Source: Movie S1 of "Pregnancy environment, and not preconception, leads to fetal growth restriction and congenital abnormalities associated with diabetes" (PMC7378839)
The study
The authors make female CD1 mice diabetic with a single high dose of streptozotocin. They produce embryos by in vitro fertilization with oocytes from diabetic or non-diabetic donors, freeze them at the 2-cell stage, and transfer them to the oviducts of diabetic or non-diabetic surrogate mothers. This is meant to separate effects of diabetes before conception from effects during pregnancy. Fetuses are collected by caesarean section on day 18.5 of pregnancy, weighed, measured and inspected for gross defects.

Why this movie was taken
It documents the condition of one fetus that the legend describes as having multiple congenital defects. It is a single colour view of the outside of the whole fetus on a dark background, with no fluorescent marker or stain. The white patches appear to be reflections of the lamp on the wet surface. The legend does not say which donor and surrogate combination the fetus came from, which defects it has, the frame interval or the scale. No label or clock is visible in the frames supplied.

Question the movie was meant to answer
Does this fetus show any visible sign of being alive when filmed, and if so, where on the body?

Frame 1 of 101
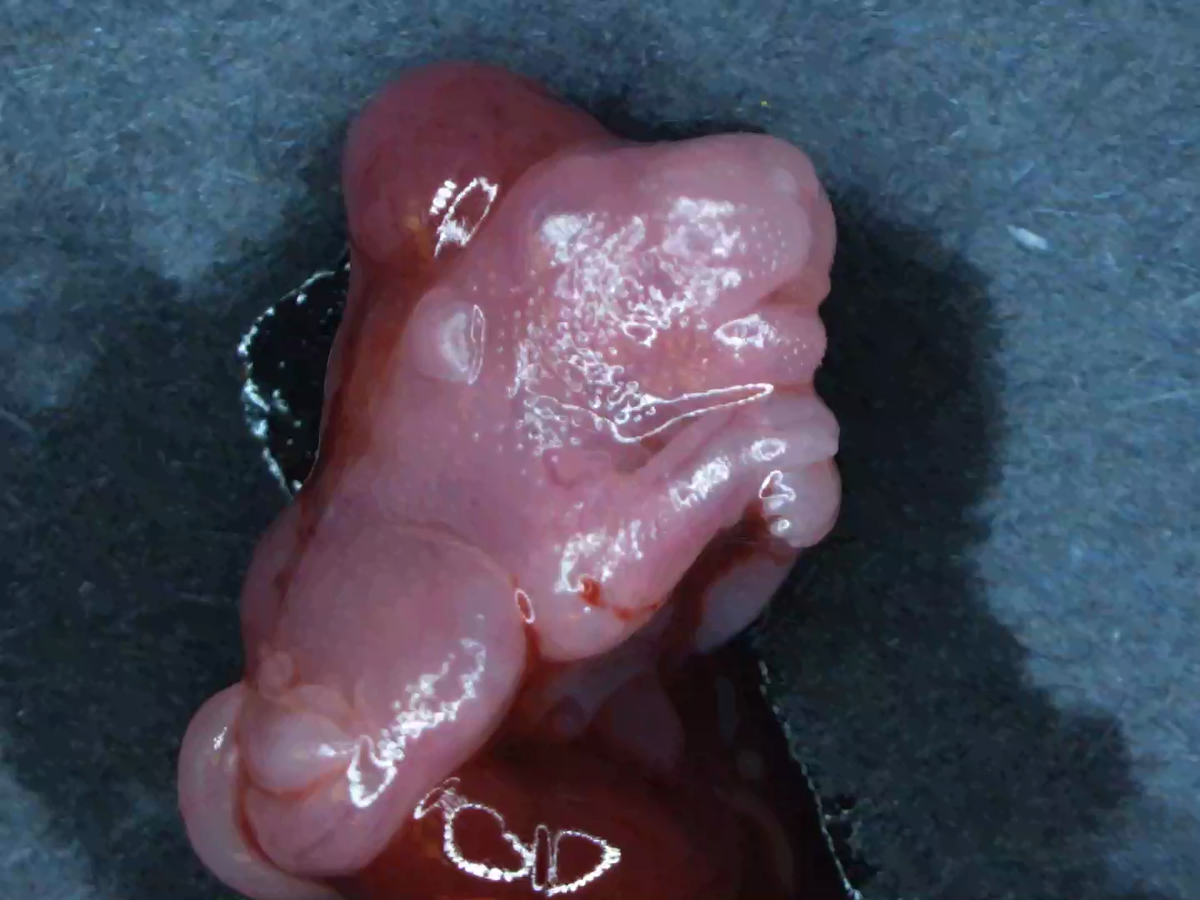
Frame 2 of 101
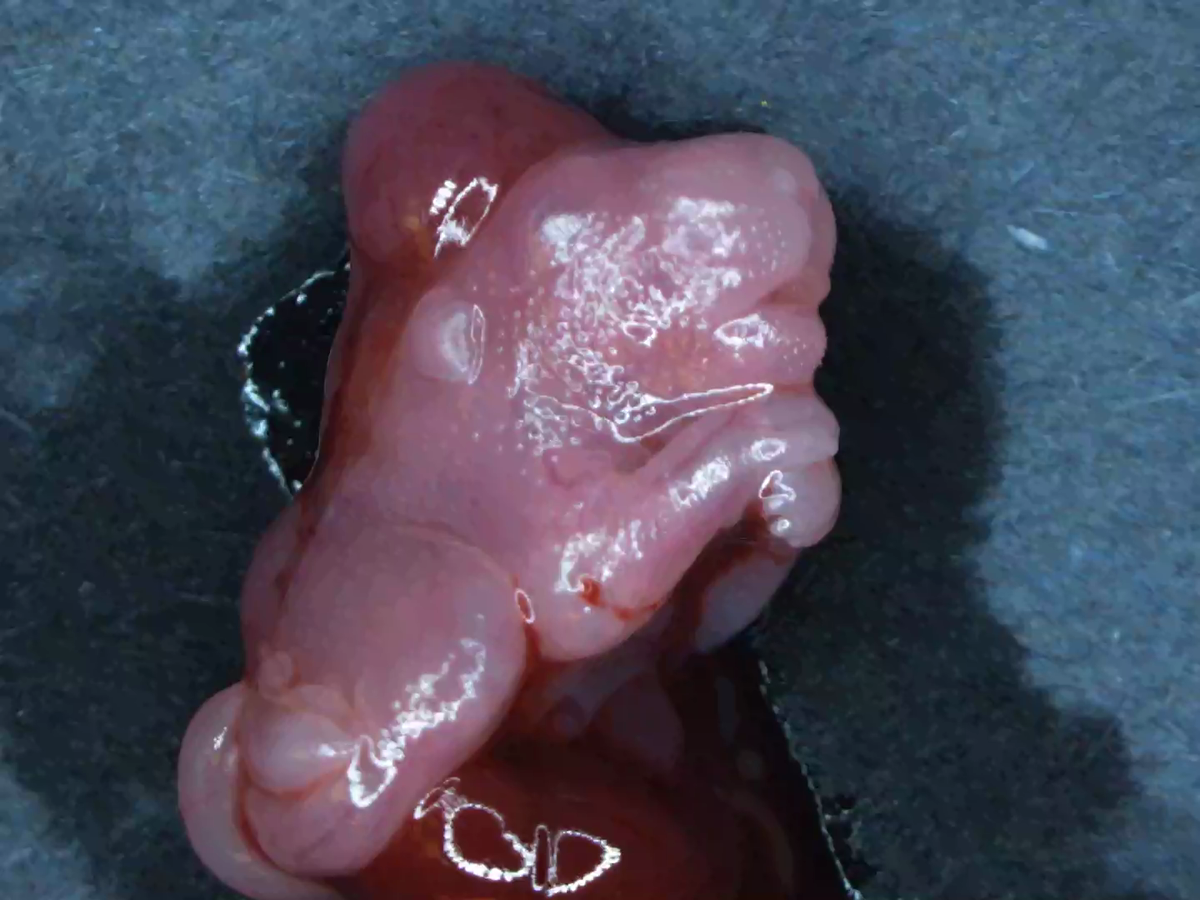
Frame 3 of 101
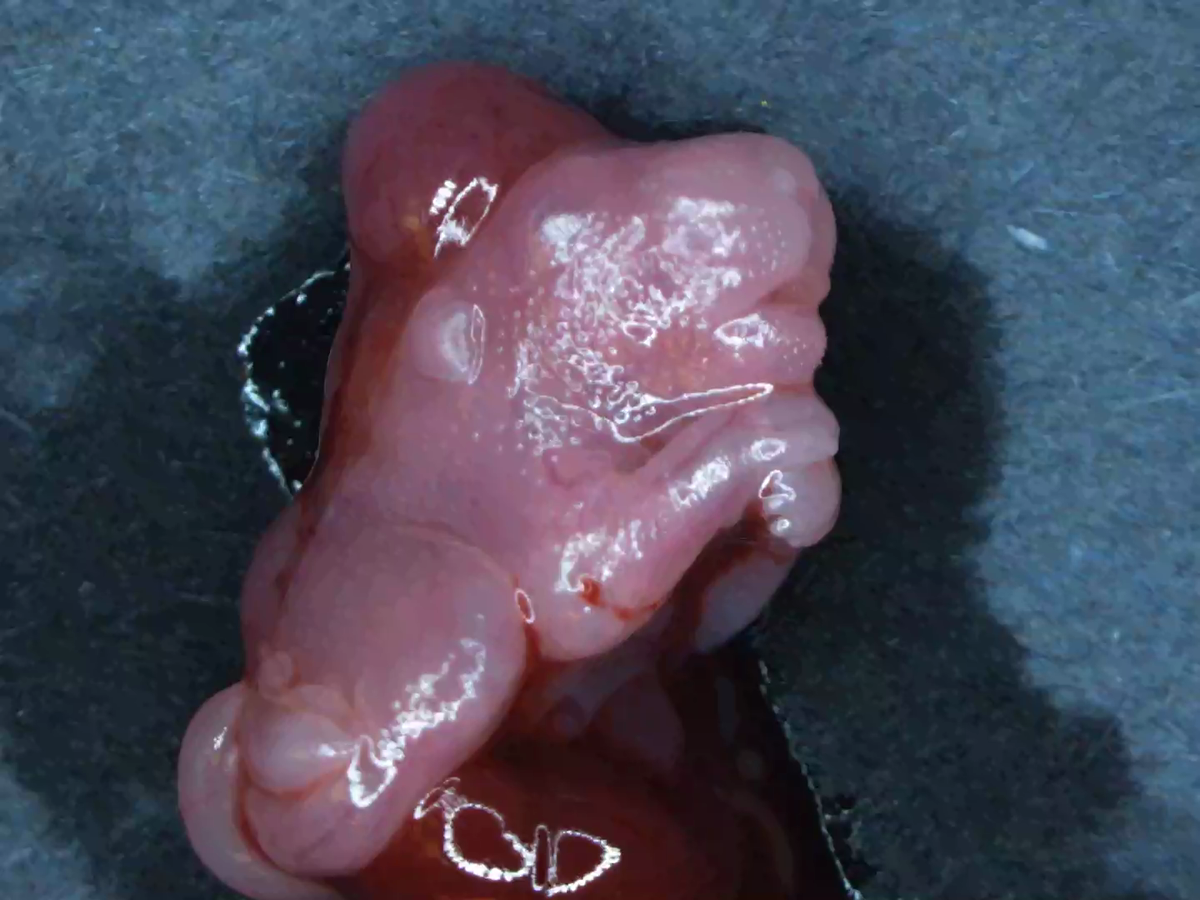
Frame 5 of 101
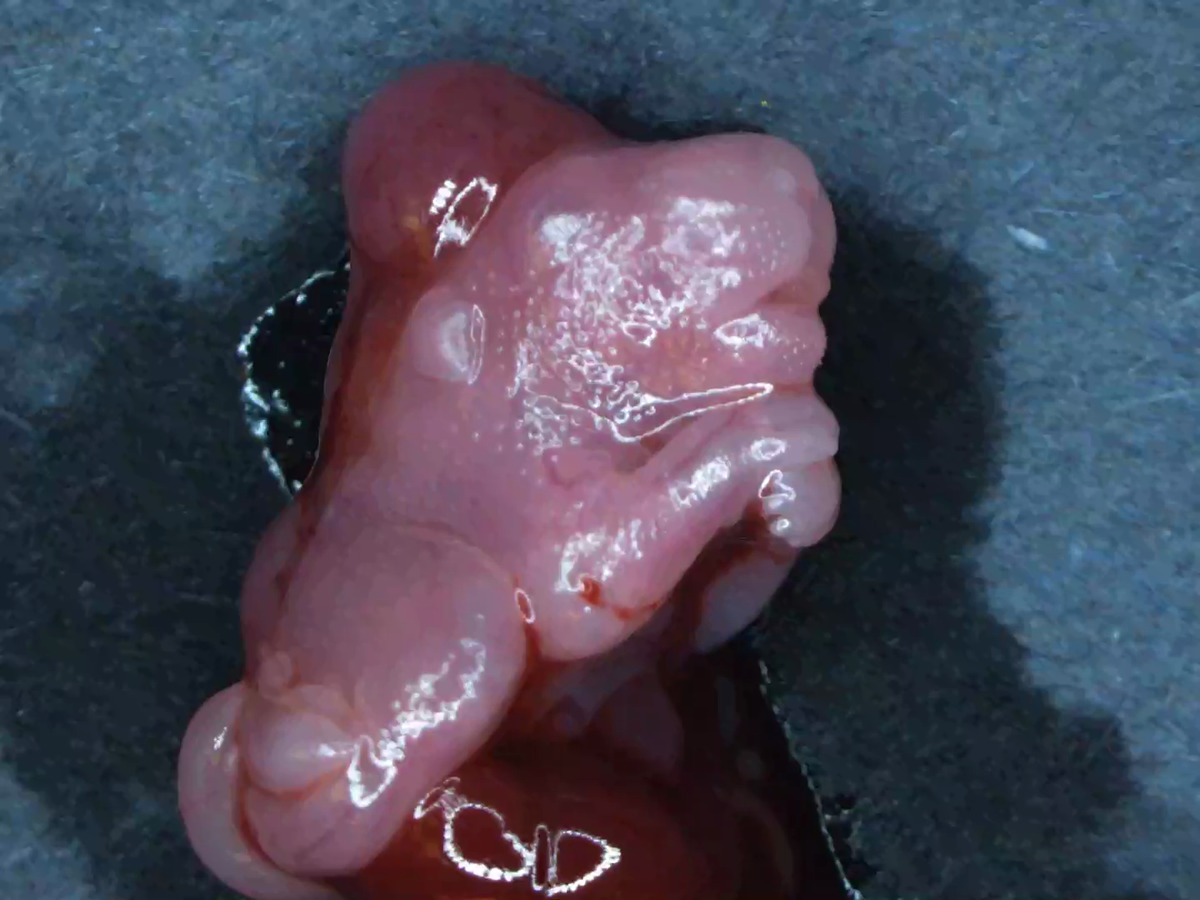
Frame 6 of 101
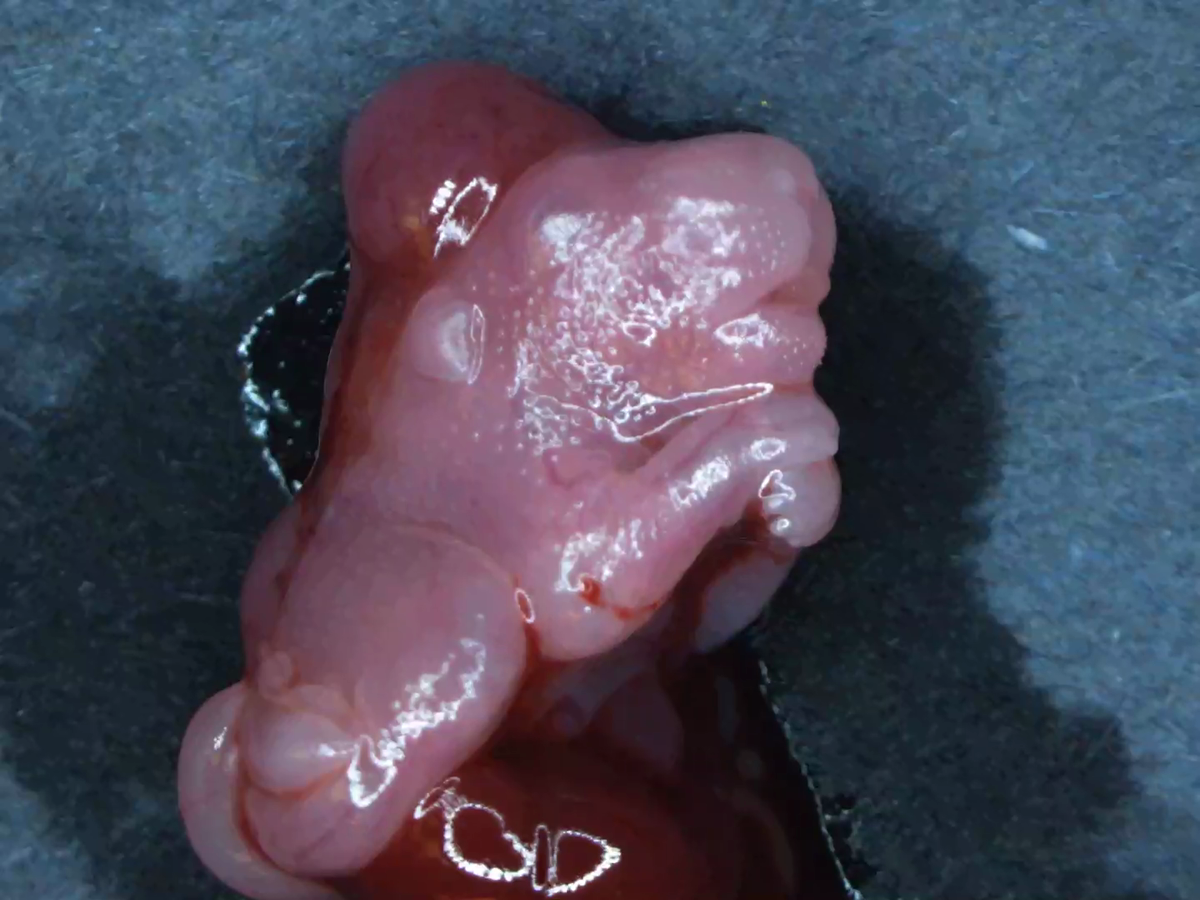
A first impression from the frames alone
The heart fires as a self-limited burst: long silence, warm-up, locked rhythm, then an abrupt missed beat. The kymograph shows no beat for 26 frames, then onsets near 27, 37, 43, 49 and 54. After that the interval holds at five frames through frame 94, and no beat follows through 101. The background does not predict this start, acceleration, plateau and sudden stop. Established knowledge: warm-up is typical of automatic pacemaker tissue, and hypoxic or cooled hearts can show pauses or exit block. Inference: the first interval (ten frames) is twice the final one (five), which would suit 2:1 block resolving to 1:1, but the six-frame intervals in between suit pacemaker warm-up better. The fetus may be cycling between bursts and silence rather than failing steadily. Only one burst is seen and its end is barely sampled, so periodicity is a guess.

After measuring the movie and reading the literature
A malformed mouse fetus's heart pauses, then warms up
In the one film of a malformed near-term mouse fetus, the exposed heart lobe is still for 25 frames, beats 13 times with gaps shrinking from about 10 to 5 frames, and has one overdue beat when the film ends.

What cannot be tested comes first. There is one film of one fetus, with one burst, no ECG, no clock, no temperature and no control. The cause of the rhythm is untested.

What is seen is clear. The exposed lobe below the forelimb is still for 25 frames, movement starts in frame 26, and 13 contractions follow. The 12 intervals are 9.75, 6.1 and 5.9 frames, then nine of 4.9-5.2. One further beat, due near frame 99, is absent at frame 101. The gap of at least 7.1 frames is shorter than the first interval, so 'abrupt stop' and 'self-limited burst' narrow to one overdue beat.

Recording faults are unlikely. No consecutive frames are identical, the background moves at most 0.015 px around the start, and contractions last about 3 frames in colour whether intervals are 10 or 5. The reflection is longer in the first beat, and a cut within the stillness is not excluded. In the silence the lobe and liver show no step above about 1% of a beat, and a 10% injected beat is detectable. Frames 1-8 are too compressed for small events.

Re-checking found a result against my first draft. At frame 99 the head and forelimb make a step 0.57 of the usual one, and about 1.0 in snout and paw, above all 62 non-onset frames, while lobe and liver do nothing. Since head and limb normally move 0.5-1 frame before the lobe, this could be an impulse that failed to reach the lobe, or a twitch. It is one event. No such step occurs midway in the first interval, and none above 0.26 in frames 10-25, although the head is noisy. A weak sideways head sway in the silence is not beyond drift. I therefore raise conduction block to about 15% and keep pause with pacemaker warm-up, from failed formation or exit, at about 60%.

The lobe also relaxes less as beats quicken (rest 0 to about -5 px), as expected for slowly relaxing muscle with less filling time (inference).

The paper says only 'persisting heartbeat'; its four figures and supplement text give no rhythm. Group beating outside normal circulation goes back to Luciani, and shortening intervals before a missed beat are sinoatrial Wenckebach. What remains is an unreported instance in one excised fetus. It shows that a brief look could have fallen within a pause.

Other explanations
1. Conduction block to the lobe (AV block), about 15%, raised after re-checking. For: 9.75 is near 2 x 5; head and limb movement precedes the lobe by about 0.5-1 frame; the frame-99 step occurs without the lobe. Against: intervals of 6.1 and 5.9 follow; no leader step midway in the first interval; liver moves with every true beat but not at 99; the silence holds about 5 cycles with no step above 0.26. The frame-99 step may be a head or paw twitch.
2. Sinoatrial exit block, including Wenckebach: shortening intervals then a drop fit; nine near-equal intervals and a 25-frame silence fit less well. Part of the leading account; surface motion cannot separate it from sinus arrest.
3. Freeze, cut or varying capture rate, about 8%. Against: no consecutive frames identical; background shift at most 0.015 px in frames 24-30 and no background step at onset; contraction lasts 2.8-3.1 frames in red signal while intervals halve. Against this reading of mine: by the reflection, beat 1 lasts 4.3 and later beats 3.1-3.7 frames. A cut in the still period with nothing moving is not excluded.
4. Gasping or hiccup moving the lobe, about 10%. For: head and limb lead. Against: lobe edge shifts 6-7 px from rest (about 1.9 px swing per beat at plateau) against under 1 px for head and forelimb (about 0.4-0.5 px swing), and the lobe pales.
5. Handling stimulus, about 5%: no tool or background shift seen; touch before frame 1 or out of view not excluded.

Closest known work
Nearest: PMC11604727 (opened): Luciani's group beating in an isolated frog heart, 1873. Same: beats in groups in a heart outside normal circulation. Differs: frog, later equated with Wenckebach block.
PMC12905712 (opened): sinoatrial Wenckebach, shortening P-P intervals then a dropped P and group beating. Same: shortening then missed beat. Differs: adult human ECG, no long plateau.
PMC4337365 (opened): review; exit block and pacemaker dysfunction give long pauses, adenosine among causes. HCN4-null embryos slow without arrhythmia.
PMC7641277 (opened): nonfiring periods in adult mouse mutant SAN cells, sinus pauses in mutant hearts under vagal stimulation; none in wild type.
PMC10214849 (opened): SAN disorder review. PMC9866089 (opened): cultured E10.5 hearts, no such pattern in passages seen.
Left as new: only this instance, the intervals in one excised malformed E18.5 mouse fetus. None of ten searches returned one like it; that is not proof of absence.

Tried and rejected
Freeze or splice: identical frames, background shift, two-frame differences, similarity matrix: no sign; cut in stillness not excluded. Variable frame rate: contraction duration nearly constant in red signal, but reflection longer in beat 1. Hidden beats in the silence: none in liver or lobe with injected controls; head and forelimb test weak (noise 0.26). Rhythm in the silence: weak 5.5-frame head sway, not beyond plausible drift. Blocked event in the first interval: none. Blocked event after the last beat: my first report said none; a step at frame 99 was then found. Beats per minute not computed. A check failed in part on a library argument and was replaced by a check.

